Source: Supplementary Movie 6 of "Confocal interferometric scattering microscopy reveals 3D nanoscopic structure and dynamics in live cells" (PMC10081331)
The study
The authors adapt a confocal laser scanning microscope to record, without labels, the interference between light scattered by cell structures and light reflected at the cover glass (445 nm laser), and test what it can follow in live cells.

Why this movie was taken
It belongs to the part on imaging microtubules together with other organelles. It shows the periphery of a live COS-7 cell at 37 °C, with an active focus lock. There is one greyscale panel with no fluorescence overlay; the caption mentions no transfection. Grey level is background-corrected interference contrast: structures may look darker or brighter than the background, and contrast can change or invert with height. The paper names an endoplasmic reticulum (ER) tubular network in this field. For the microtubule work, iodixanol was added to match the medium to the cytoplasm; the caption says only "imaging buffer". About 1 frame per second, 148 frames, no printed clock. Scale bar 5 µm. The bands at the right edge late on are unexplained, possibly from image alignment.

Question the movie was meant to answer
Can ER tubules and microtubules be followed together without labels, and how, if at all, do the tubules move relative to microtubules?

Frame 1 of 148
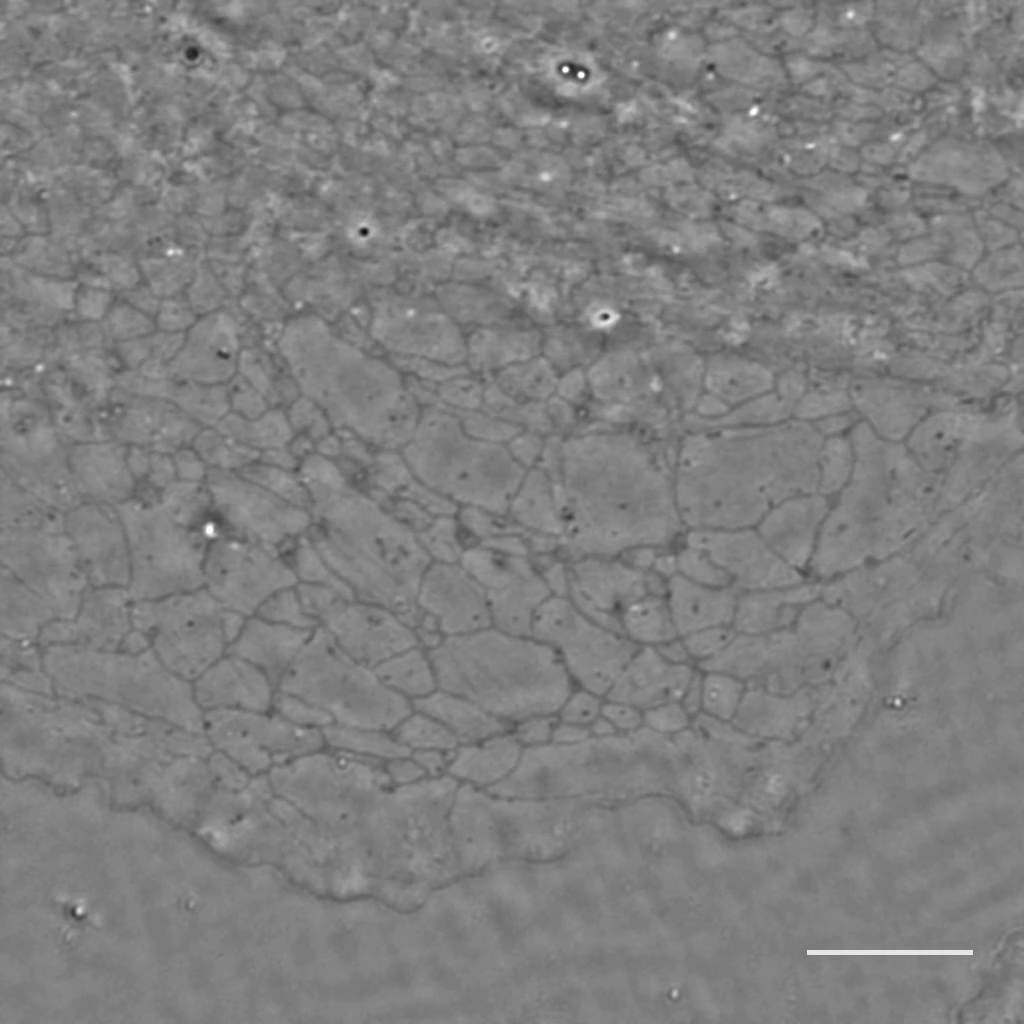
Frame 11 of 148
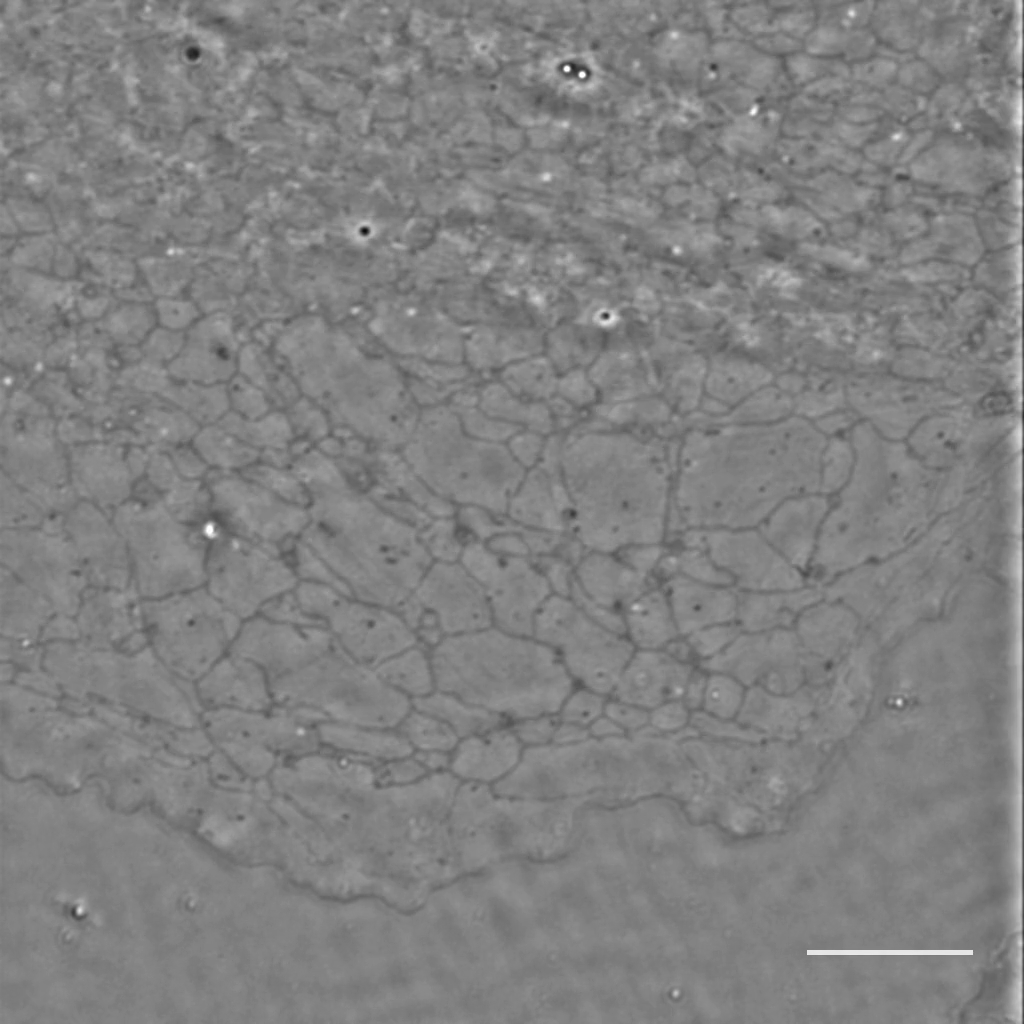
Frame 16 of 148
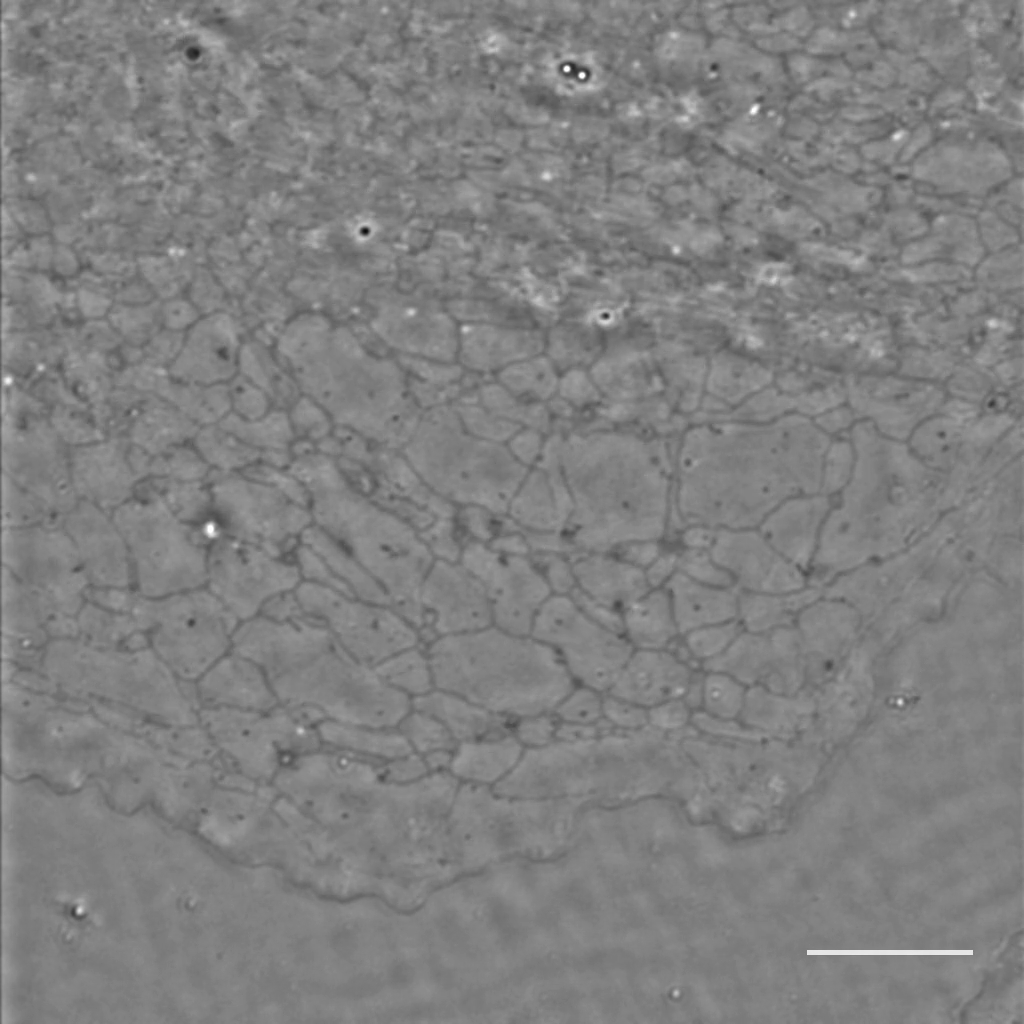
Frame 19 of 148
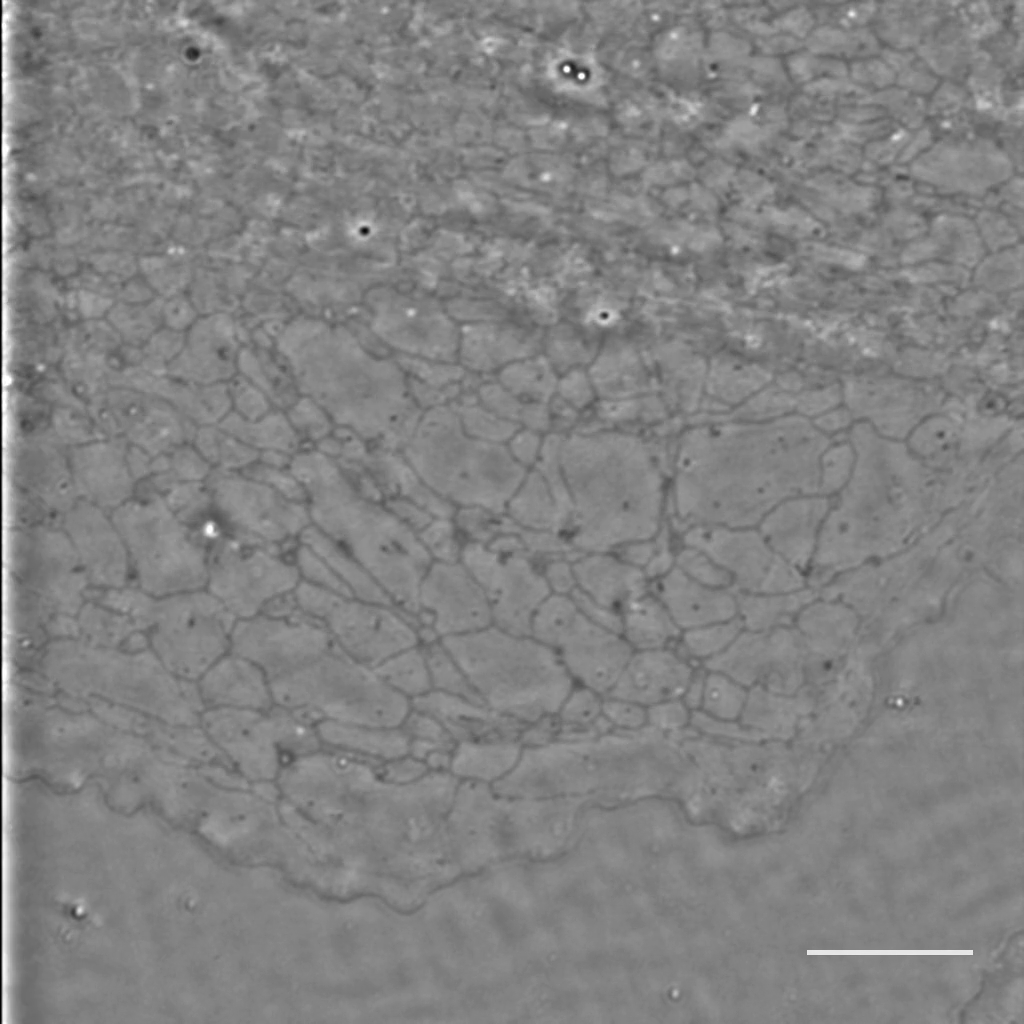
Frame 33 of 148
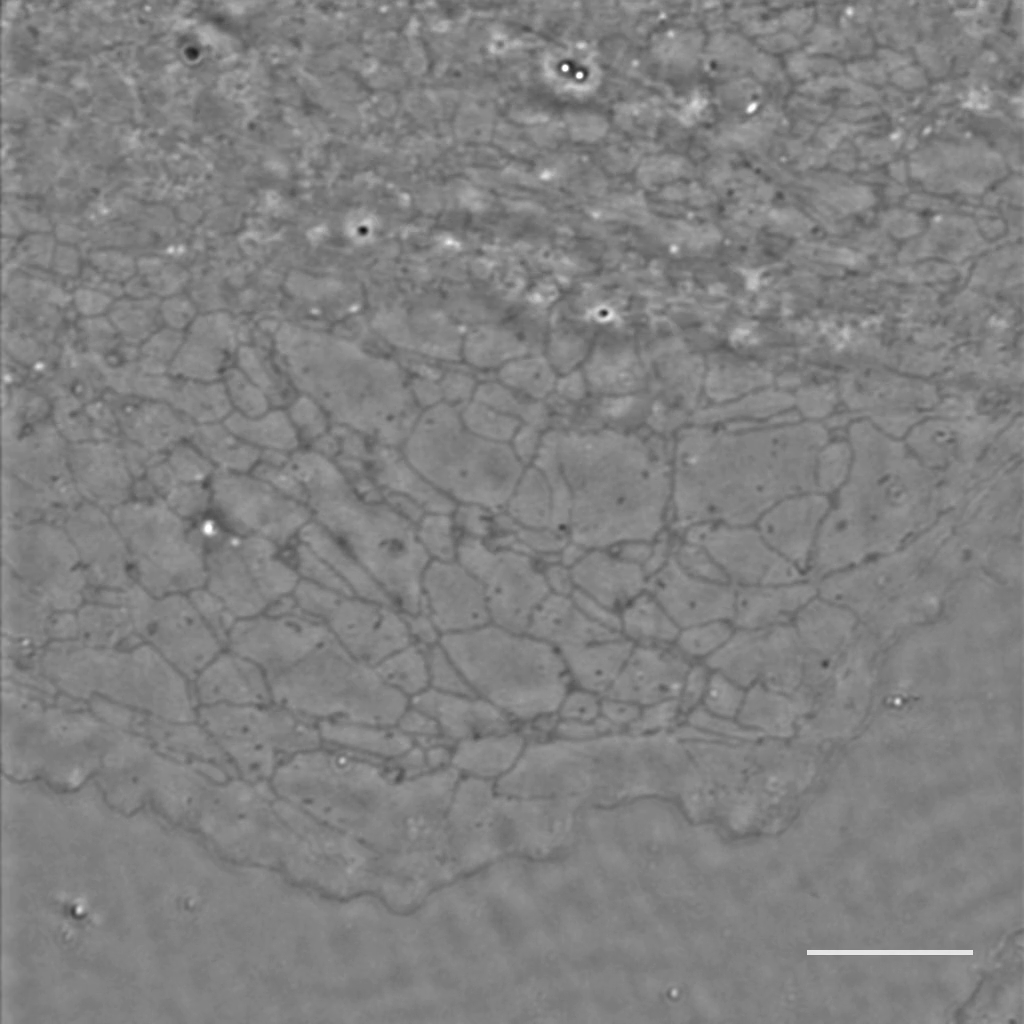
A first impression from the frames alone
The fast ER extension may be too fast for ordinary motor sliding. Seen: as measured in the notes, the tip gains about 4 µm between two frames about 1 s apart, along a straight line, then stays connected. Established: a speed well above microtubule growth argues against a growing-tip ride, but several µm/s is also high for typical kinesin-driven ER sliding, which is usually of order 1 µm/s. The notes treated sliding as sufficient. Inference: the burst could be several motors on a low-load tubule, release of a tubule stored under tension, a snap onto an adjacent strand, or an existing tubule dropping into the interference focus along a filament. The last would not be extension at all. The thickened tip and lasting attachment favour real movement, but the in-between positions are not sampled.

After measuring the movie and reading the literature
Fast ER tubule run, already reported
In one live cell, the end of an endoplasmic reticulum tube appears about 4 µm further along a faint filament one second later; the source paper already shows this event and attributes it to motor-driven sliding along a microtubule.

The decisive tests, sub-second imaging with ER and tubulin labels and motor inhibition, cannot be run on this movie. The account rests on 1 event in 1 cell, with 0 independent repeats.

The displacement is real. In frame 16 an ER tubule ends freely in one polygon; in frame 17 a dark end lies in the next polygon, 3.9 µm along the same line. Drift is below one pixel and no frames repeat. At about 1 s per frame this is 3.6-4.3 µm/s. The paper's 20 s panels look closest, by eye, to frames about 20 apart, which supports the average interval. The next stretch fills by frame 18, giving about 2.2 µm/s over two frames (inference), and the line reaches the marginal strands by about frame 20.

Not everything fits a simple extension. In frame 17 about 0.5 µm just behind the dark end has almost no line contrast, though it does by frame 18, and the stretch nearest the junction reaches full contrast only in frame 20. A thin or off-axis tubule, a carrier running ahead, or part of a tubule changing height could each do this. I have lowered my confidence accordingly.

For sliding, the path already carried a faint line that the paper marks as a microtubule, and a dark free end is seen in both frames. The pre-existing line and the speed argue against a growing microtubule tip. Tension release is unlikely because tension should retract a free end. Motor sliding remains best, at about 75%; no motor was tested.

Is it too fast for motors? The evidence does not support that. The source paper reports a mean ER-tip speed of about 2 µm/s in Fig 4f-g and Movies 6 and 7 and suggests motor-dependent extension. A review gives up to 5 µm/s for highly motile ER tubules and potentially interacting organelles, but also says the COS-7 ER is much less dynamic than in other lines, so it is not a direct match.

Movie 7 is a crop of the same recording. Movie 2 gave no comparable run with an unvalidated detector, and Movie 4 was not analysed. In Movie 6 the detector splits long lines, so it cannot say how common such steps are.

The event and its explanation are in the source paper. What is left is the single-interval speed and the frame-by-frame details, which do not establish a new mechanism.

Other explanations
1. Existing tubule coming into focus, about 8%. For: the faint prior line, the gap in frame 17, and distal contrast appearing before proximal contrast. Against: a dark free end in both frames, and 5.9-6.3 µm filling a frame later. Whether neighbours changed contrast together was not measured.
2. A vesicle or separate membrane carrier leading or moving ahead of the tubule, about 8% as a distinct cause. For: darker end, gap behind it. Against: no round dense body resolved. It would also use motors.
3. Tension release, about 3%: tension should retract a free end (established physics), and the tubule looked bowed beforehand (by eye).
4. Sideways snap of a neighbouring strand, about 3%: the polygon's left wall stays in frames 17-23 (by eye).
5. Growing microtubule tip, under 2%: too fast, and the line predates the run.
6. Wrong frame interval: paper panels labelled 20 s apart look closest by eye to frames about 2-4 and 21-24. This supports about 1 s on average but cannot show that the 16-17 interval was regular.

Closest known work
PMC10081331 (opened, source): nearest; same event, mean about 2 µm/s, motor sliding. Left over: the single-interval displacement and the frame-by-frame details. PMC8472773 (opened passages; review): motor-driven outward sliding, up to 5 µm/s for highly motile tubules and potentially interacting organelles; not this cell, not label-free. PMC7090928 (opened passages): kinesin sliding as the major ER motility in cultured cells; motor-independent sliding in vitro. PMC5705721 (opened, no speed match) and PMC8355327 (opened, no extension speed in passages). Friedman 2010 and Waterman-Storer 1998 seen only as citations.

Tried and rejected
Drift or repeated frames as cause. First new-line detector missed the known event and was discarded; the revised one found it among 9 detections, 1.48-2.21 µm long, with frames 16 and 17 of this event included. No other detection showed a 4 µm step, but the detector splits long lines (it reported the known 17th-frame event as 1.58 and 2.05 µm), so it cannot exclude one. Movie 7 as replicate: rejected, same recording. A speed profile from Movie 2: no usable event. A tubule at final contrast already on the path in focus: rejected; one out of focus is not excluded.

